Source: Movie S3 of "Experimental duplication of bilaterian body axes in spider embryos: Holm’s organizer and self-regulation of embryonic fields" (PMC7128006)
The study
The authors revisit classical embryological manipulations in spiders, using laser ablation and grafting with time-lapse recording, to ask how embryonic fields form the anterior-posterior and dorsal-ventral body axes.

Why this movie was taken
It follows a Parasteatoda tepidariorum (common house spider) embryo after a laser was applied to a large region opposite the cumulus (cm), in the presumptive ventral region, at the cumulus-shifting stage. Left: untreated sibling. Right: irradiated embryo; the irradiation area is shown in red. The cumulus is a small cell cluster that moves from the centre of the germ disc to its rim. The live part names no fluorescent marker; the clock reads days:hours:minutes, starting 10 min before irradiation. Both embryos were fixed within 20 min of the last live image and stained for sog transcripts (red, ventral midline), Delta transcripts (green, differentiating neural cells) and DNA (blue or white). Labels: a, anterior; p, posterior; L and R, left and right fields. Scale bars 100 µm.

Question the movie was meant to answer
How does the embryo develop after this large region is irradiated, compared with an untreated sibling?

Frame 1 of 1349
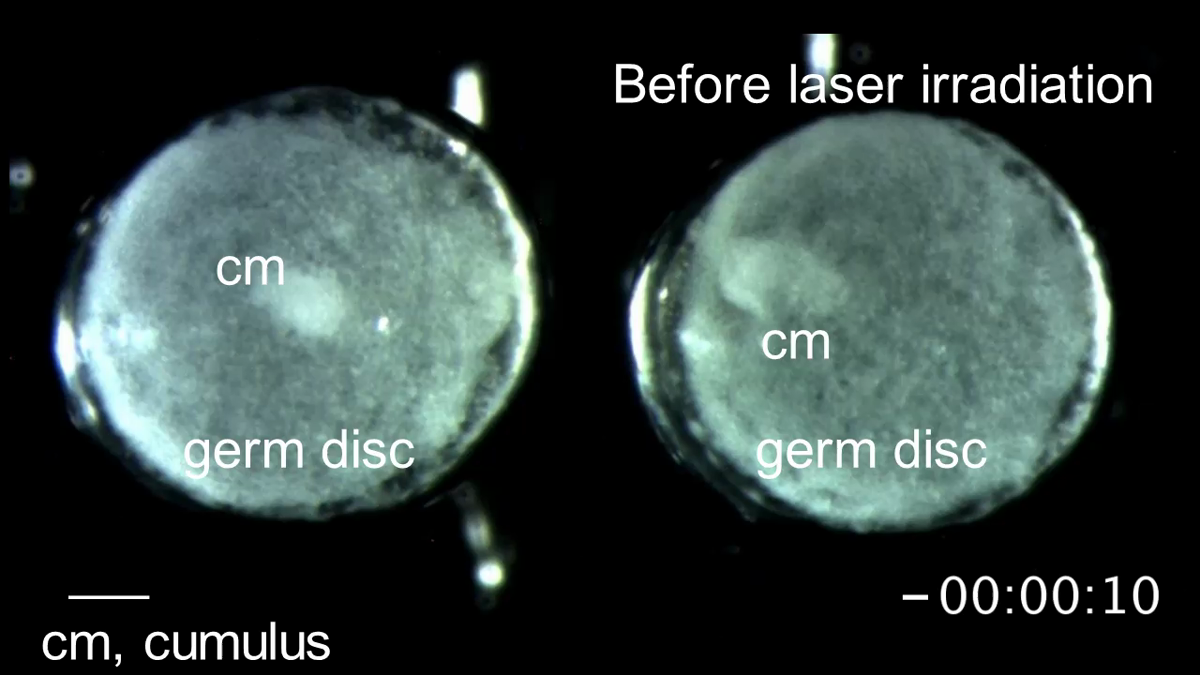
The spider germ disc is a sheet of embryonic cells over yolk, and in both siblings it is still intact and flattened over the egg, before any germ band has formed. It begins roughly radially symmetric: its centre will become posterior and its rim anterior. From other work in Parasteatoda, the cumulus, a cluster of mesenchymal cells beneath the epithelium, breaks this symmetry by migrating from centre to rim. Its cells express Dpp, a BMP ligand that activates signalling in the overlying ectoderm and marks the dorsal side, while Sog, a BMP antagonist, is needed for ventral fate on the opposite side.

Here the cumulus shows as a dense pale patch in reflected light. It lies near the disc centre in the untreated embryo, but close to one edge, broader and trailing inward, in the embryo to be irradiated. That second embryo may be further through the shift, although a tilted egg would also displace the cumulus in this view.

Ten minutes from now the laser will hit a large area of presumptive ventral tissue, sparing the dorsal signalling source. The test is whether the remaining cells can regulate to form one normal axis, or whether losing the ventral territory leaves left and right fields incomplete or separated.

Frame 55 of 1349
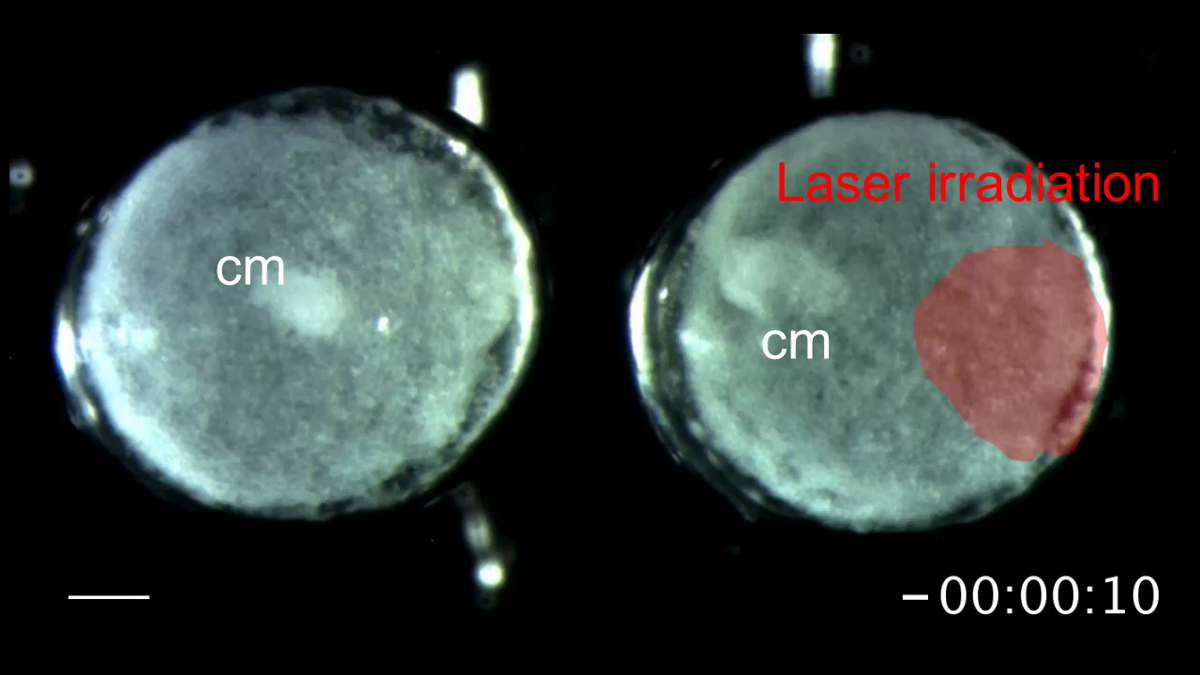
Neither embryo has developed over this interval: the clock still reads 10 minutes before irradiation and the tissue is unchanged, so the mask marks the planned target and shows no injury yet.

The position of the target says which cells will be tested. It covers a broad sector of the germ disc opposite the cumulus, reaching from near the visible margin most of the way toward the centre, while sparing the cumulus and the flanking ectoderm. Because the disc's rim-to-centre direction foreshadows anterior to posterior, the laser should hit presumptive ventral cells at several future axial levels, probably including some anterior ones.

The Dpp source should therefore survive, along with cells on both sides that could form left and right fields. If dorsal-ventral fate is set by signalling across the whole disc, the survivors could probably reassign ventral identity among themselves. If cells are already committed, or the wound blocks their rearrangement, a ventral gap is more likely.

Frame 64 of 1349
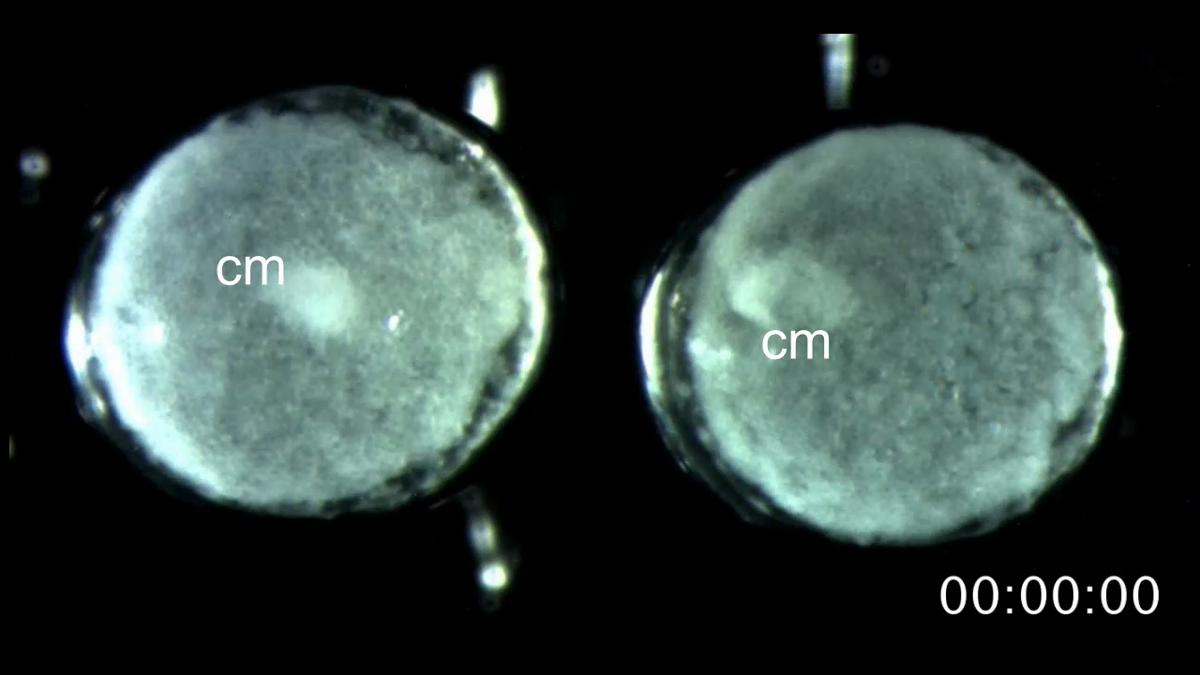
The laser has now injured the presumptive ventral ectoderm. In the treated embryo, the smooth sheet opposite the cumulus has become rough and mottled with small dark pits, roughly where the target was mapped. The untreated sibling stays smooth, so this is damage rather than a normal step of germ-disc development. The pits are probably spots where cells were killed or pulled apart by heat or tiny vapour bubbles, but these images cannot show which individual cells are dead.

The damaged tissue has not opened into one large hole, and the egg has kept its shape. The wounded sheet therefore still covers the yolk, at least for now, and dying cells may remain in place before they are cleared or neighbours close in.

The cumulus remains a compact patch on the far side, so the presumed Dpp source was spared along with the flanking ectoderm. Both eggs moved slightly as a whole, with no clear cumulus migration within either disc.

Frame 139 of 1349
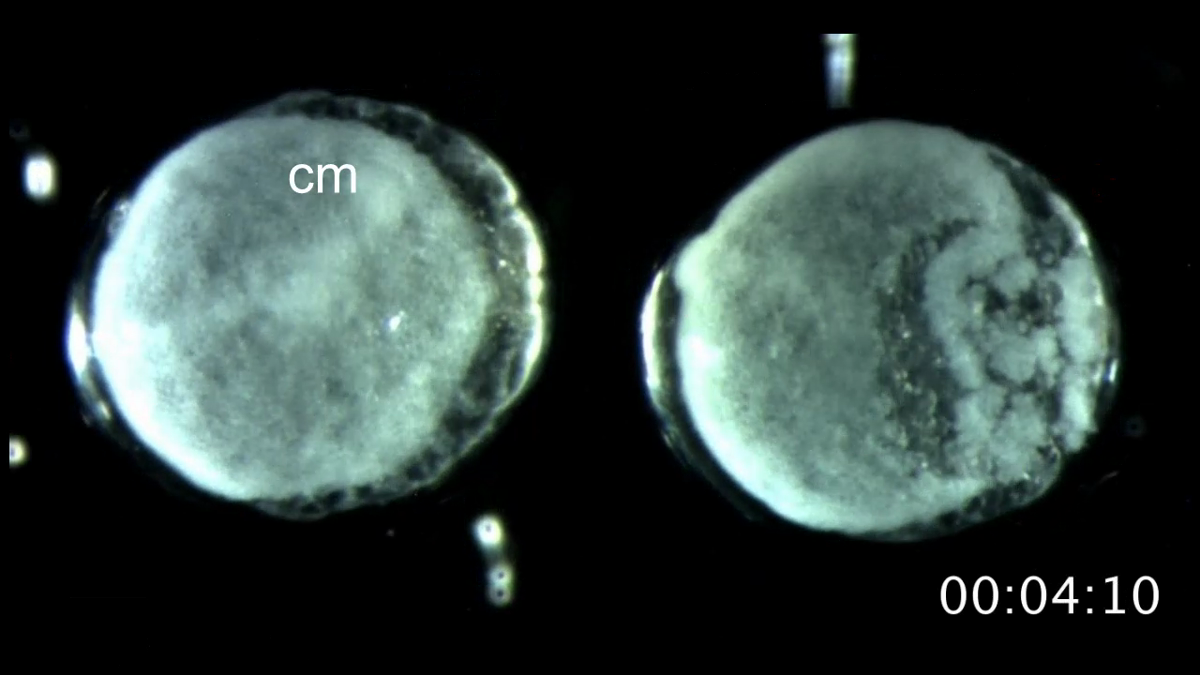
The irradiated ectoderm has stopped behaving as an epithelium and separated from the living disc. Branching fissures split it into islands within 10–20 minutes, consistent with dying cells shrinking and losing adhesion. A crack then follows the border with healthy tissue and opens slowly from about 2 hours. Near 3 h 10 min the dead mass springs away from the disc by roughly 30–40 µm, turning the crack into a wide crescent that exposes what is probably yolk. The gap therefore opens largely because the dead piece tears loose, while the healthy edge only continues the slow drift of the whole disc. The surviving edge has not closed over the wound.

The cumulus nevertheless completes its shift: it leaves the paler central patch, reaches the opposite rim by about 1.5–2 hours, stands there as a bright knob until about 3.5 hours, and then becomes indistinct. Its migration therefore did not require intact presumptive ventral tissue at this stage. The sibling's cumulus starts later, pulling out of the central patch as a second pale lobe by about 2 hours, and is now approaching the rim, confirming that the treated embryo was developmentally ahead.

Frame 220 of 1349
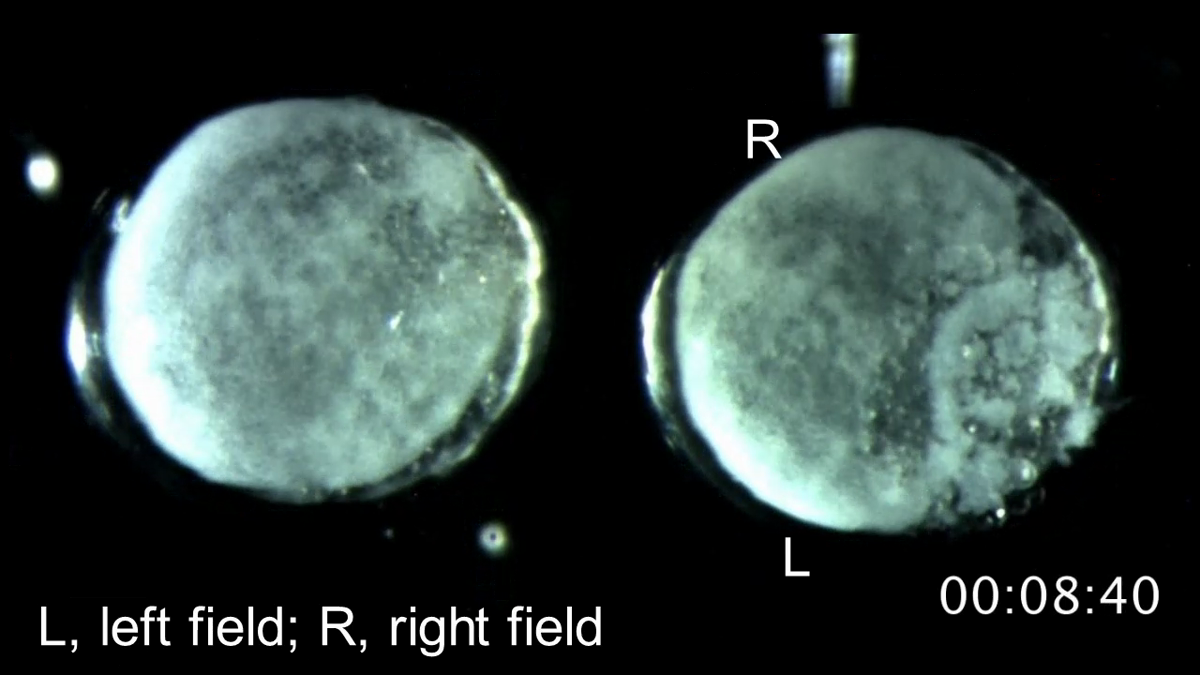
The untreated sibling completes its cumulus shift and begins to form its dorsal field. The cumulus reaches the rim by about 5 to 5.7 hours, stays there as a compact patch until nearly 8 hours, then broadens and loses its sharp outline. From 7 hours, the ectoderm beside it turns dark and speckled, and the pale central patch breaks up into a mottled pattern. In other work, the disc opens where Dpp-expressing cumulus cells reach its rim, and Dpp there induces the dorsal field (PMC7128009); here those cells are probably thinning and spreading, exposing yolk, as the radial disc starts to open.

In the irradiated embryo, dead tissue crumbles and some pieces bulge from the edge rather than rejoining the sheet. The crescent gap narrows between about 5 and 7 hours mainly because the dead mass settles back toward the disc by roughly 40 µm; the living edge hardly advances, so this is not yet wound closure. The disc interior also becomes mottled, so the living tissue probably continues its programme. The authors now mark left and right fields flanking the wound, but neither shows limbs, segments or a midline yet.

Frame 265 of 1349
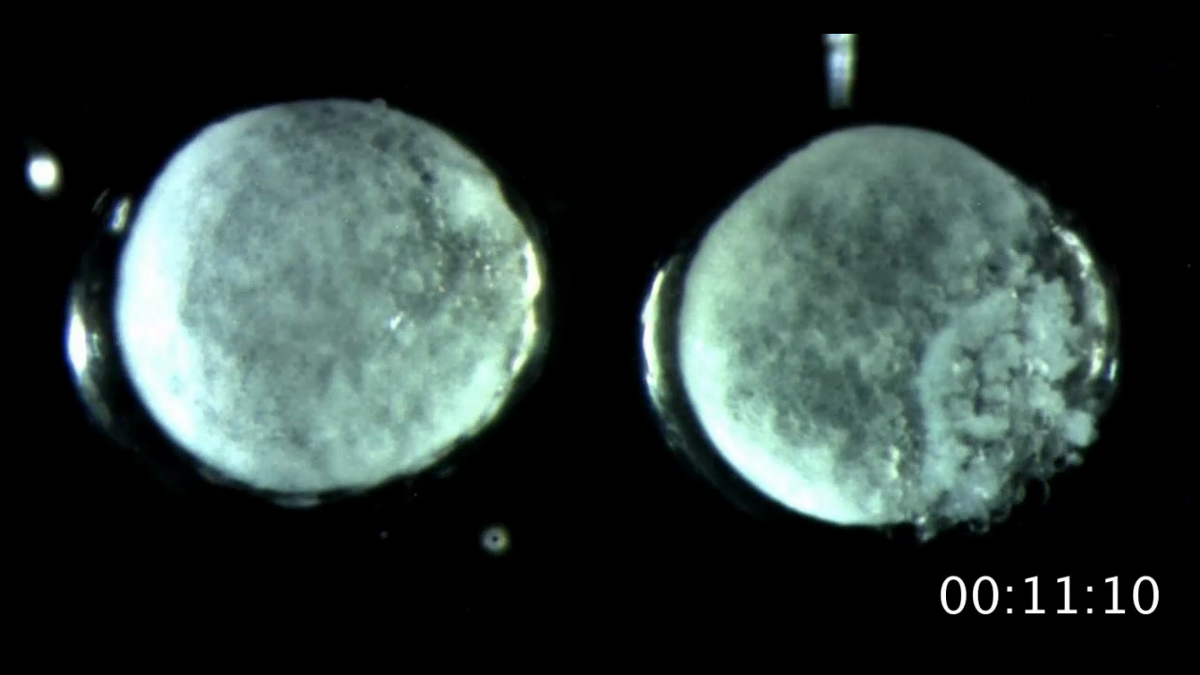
The untreated sibling continues to turn its radial disc into a germ band. Its mottled interior evens out, and between about 10 and 11 hours a sharper border appears between this darker area and the bright ectoderm along one flank. Embryonic cells are probably packing into a thicker sheet there while the interior tissue thins or spreads, although slight turning of the egg could exaggerate the edge. The darker speckled territory lies beside a compact pale patch at the rim that is continuous with the arrived cumulus, so it is probably what remains of the cumulus at the edge of the opening dorsal field. The interior pattern as a whole shifts toward this side, so tissue movement or turning carries both along.

In the irradiated embryo, the remaining crescent gap largely fills from about 9.5 hours, now on the left-field side too. Pale tissue appears in the dark strip beside the dead mass, and the living edge moves slightly outward, so surviving ectoderm is probably creeping over the yolk; the dead mass also drifts toward the disc, so settling contributes. The dead pieces remain a loose clump outside the living sheet. Narrowing the wound does not yet show that ventral fate has been restored: neither field has a visible midline or segments.

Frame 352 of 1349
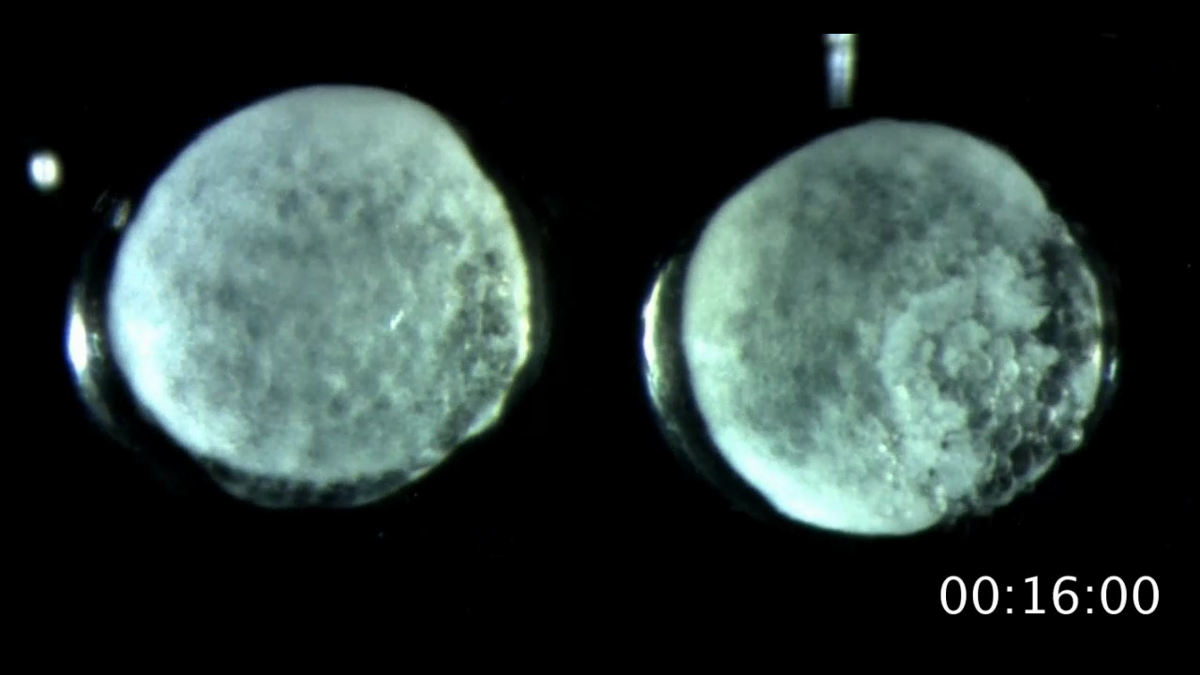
The untreated sibling is consolidating its ectoderm into a continuous sheet, while yolk becomes exposed beyond one edge. A dark band of coarse globules, probably large yolk granules under very thin extraembryonic cells, appears abruptly at one margin between 12 and 12 hours 50 minutes, widens until about 14 hours, then narrows. Embryonic tissue has probably condensed away from this territory, although turning of the egg would also bring it into view. The speckled dorsal patch meanwhile drifts along the margin, which fits tissue movement, turning, or both.

In the irradiated embryo, the dead mass is breaking up rather than rejoining the tissue. Its outer part gives way to dark globules, mainly after 14 hours, leaving yolk exposed on the far side. The gap I described as filling therefore closed only on the disc side. The surviving right-field ectoderm now ends in a smooth, rounded shoulder beside this yolk, suggesting an intact free edge. Neither field shows a clear midline or limbs, so ventral recovery remains unresolved.

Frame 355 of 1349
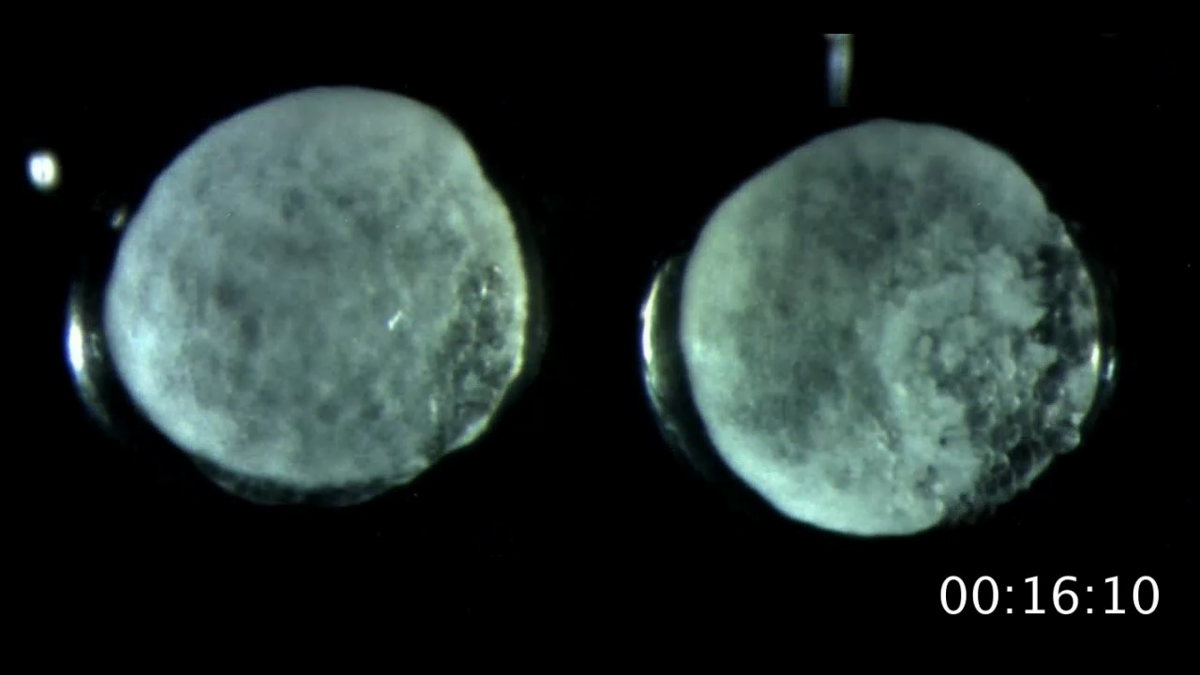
Neither embryo has visibly moved to a new stage in these 10 minutes. Both dim together, along with the bright reflections beside them, so this reflects illumination rather than tissue thinning or cell death. In the untreated sibling, the ectoderm remains a continuous sheet. The small dark spots within it stand out slightly more but keep nearly the same positions, so they are probably yolk granules or thinner places seen through the sheet, not new gaps. The speckled dorsal patch holds its place at the margin.

In the irradiated embryo, the dead fragments, the exposed yolk globules and the rounded right-field edge keep their arrangement. The wound border is therefore stable over this short time: surviving ectoderm is neither visibly retracting nor sweeping across the debris. This fits slow remodelling over hours, but it does not show whether the left and right fields will regain ventral fate or join.

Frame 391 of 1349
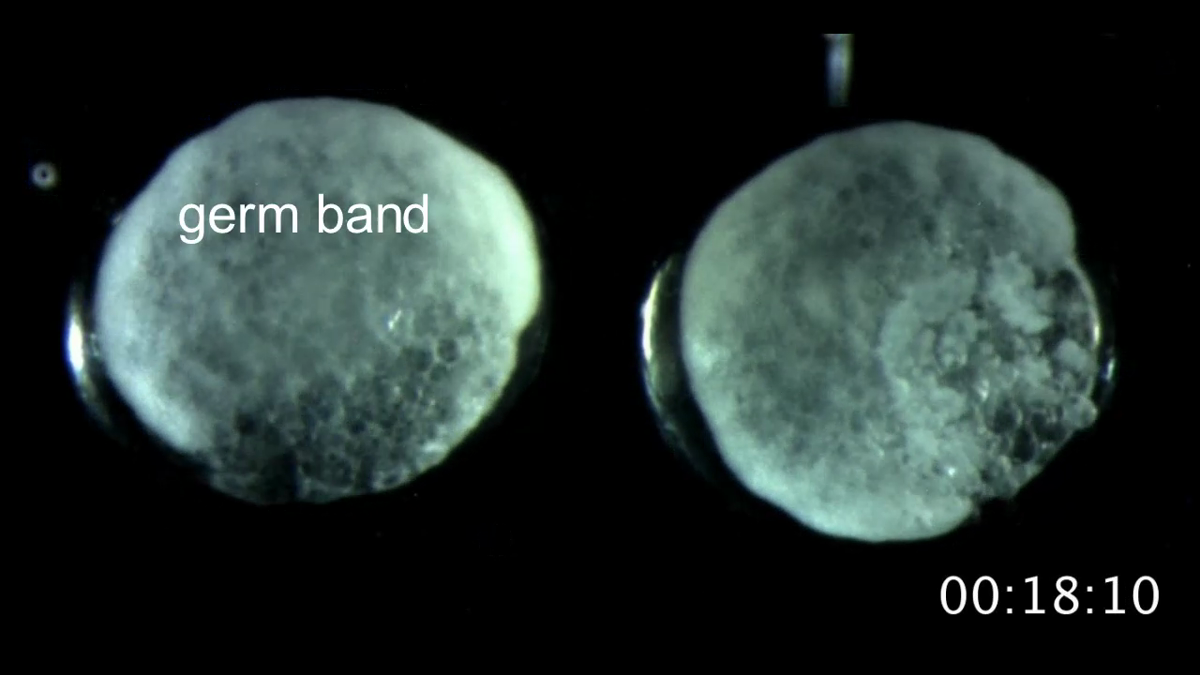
The untreated sibling turns its radial disc into a germ band, the stage the authors now label. The speckled dorsal territory moves along the margin and joins the band of exposed yolk, then widens into a broad sector of coarse globules, especially after 17 hours 30 minutes. Its cells are probably flattening over the yolk while embryonic ectoderm withdraws to either side and thickens, leaving bright, rounded edges. Some of the shift probably comes from the embryo turning. The two dark regions I treated separately are therefore probably one opening dorsal field.

In the irradiated embryo, living ectoderm condenses too: the tissue on each side of the wound bulges into a smoother shoulder, with a notch where it meets the debris. The dead mass loosens further into separate clumps over clear globules. The surviving fields therefore seem to keep thickening and shaping themselves without the ablated ventral tissue, but they have not joined across it, and no segments or midline are visible.

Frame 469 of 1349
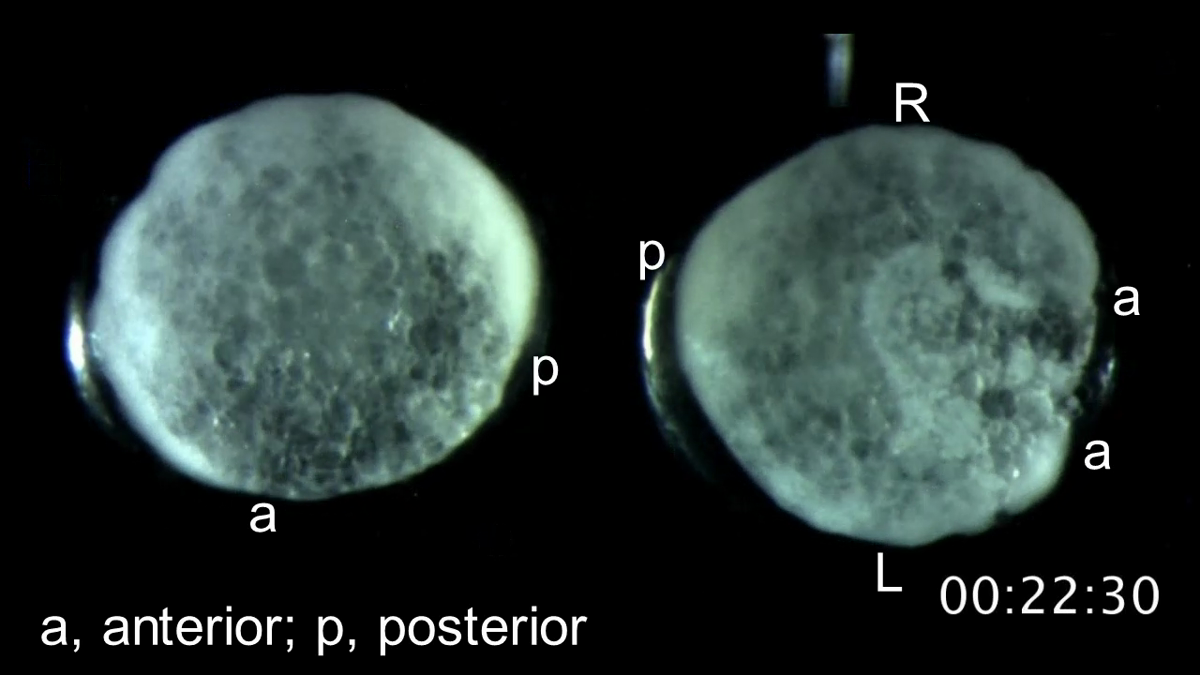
The untreated sibling is lengthening its germ band around the egg while its dorsal field keeps thinning. The exposed yolk spreads inward from the margin from about 19 hours, and by 22 hours 30 minutes round globules show through much of the middle. Extraembryonic cells there are probably flattening while embryonic cells pack into the bright rim, though some turning may contribute. The authors' axis labels refine my earlier note: the thick edges flanking the yolk include the germ band's anterior and posterior ends, rather than simply its two sides.

In the irradiated embryo, the labels show one posterior pole but two anterior ends, one on each side of the wound. Both the right and left shoulders extend along the debris and the notch between them narrows, mainly after 20 hours, without joining. Anterior-posterior polarity therefore seems to persist in each field, while ablation leaves them split anteriorly. From about 21 hours the right field's outer edge begins to undulate faintly, and a shallow notch sets off the left field's anterior end, probably the first outward signs of segmental subdivision. Globules also appear within the tissue between the fields, perhaps through thinning. No midline is visible yet.

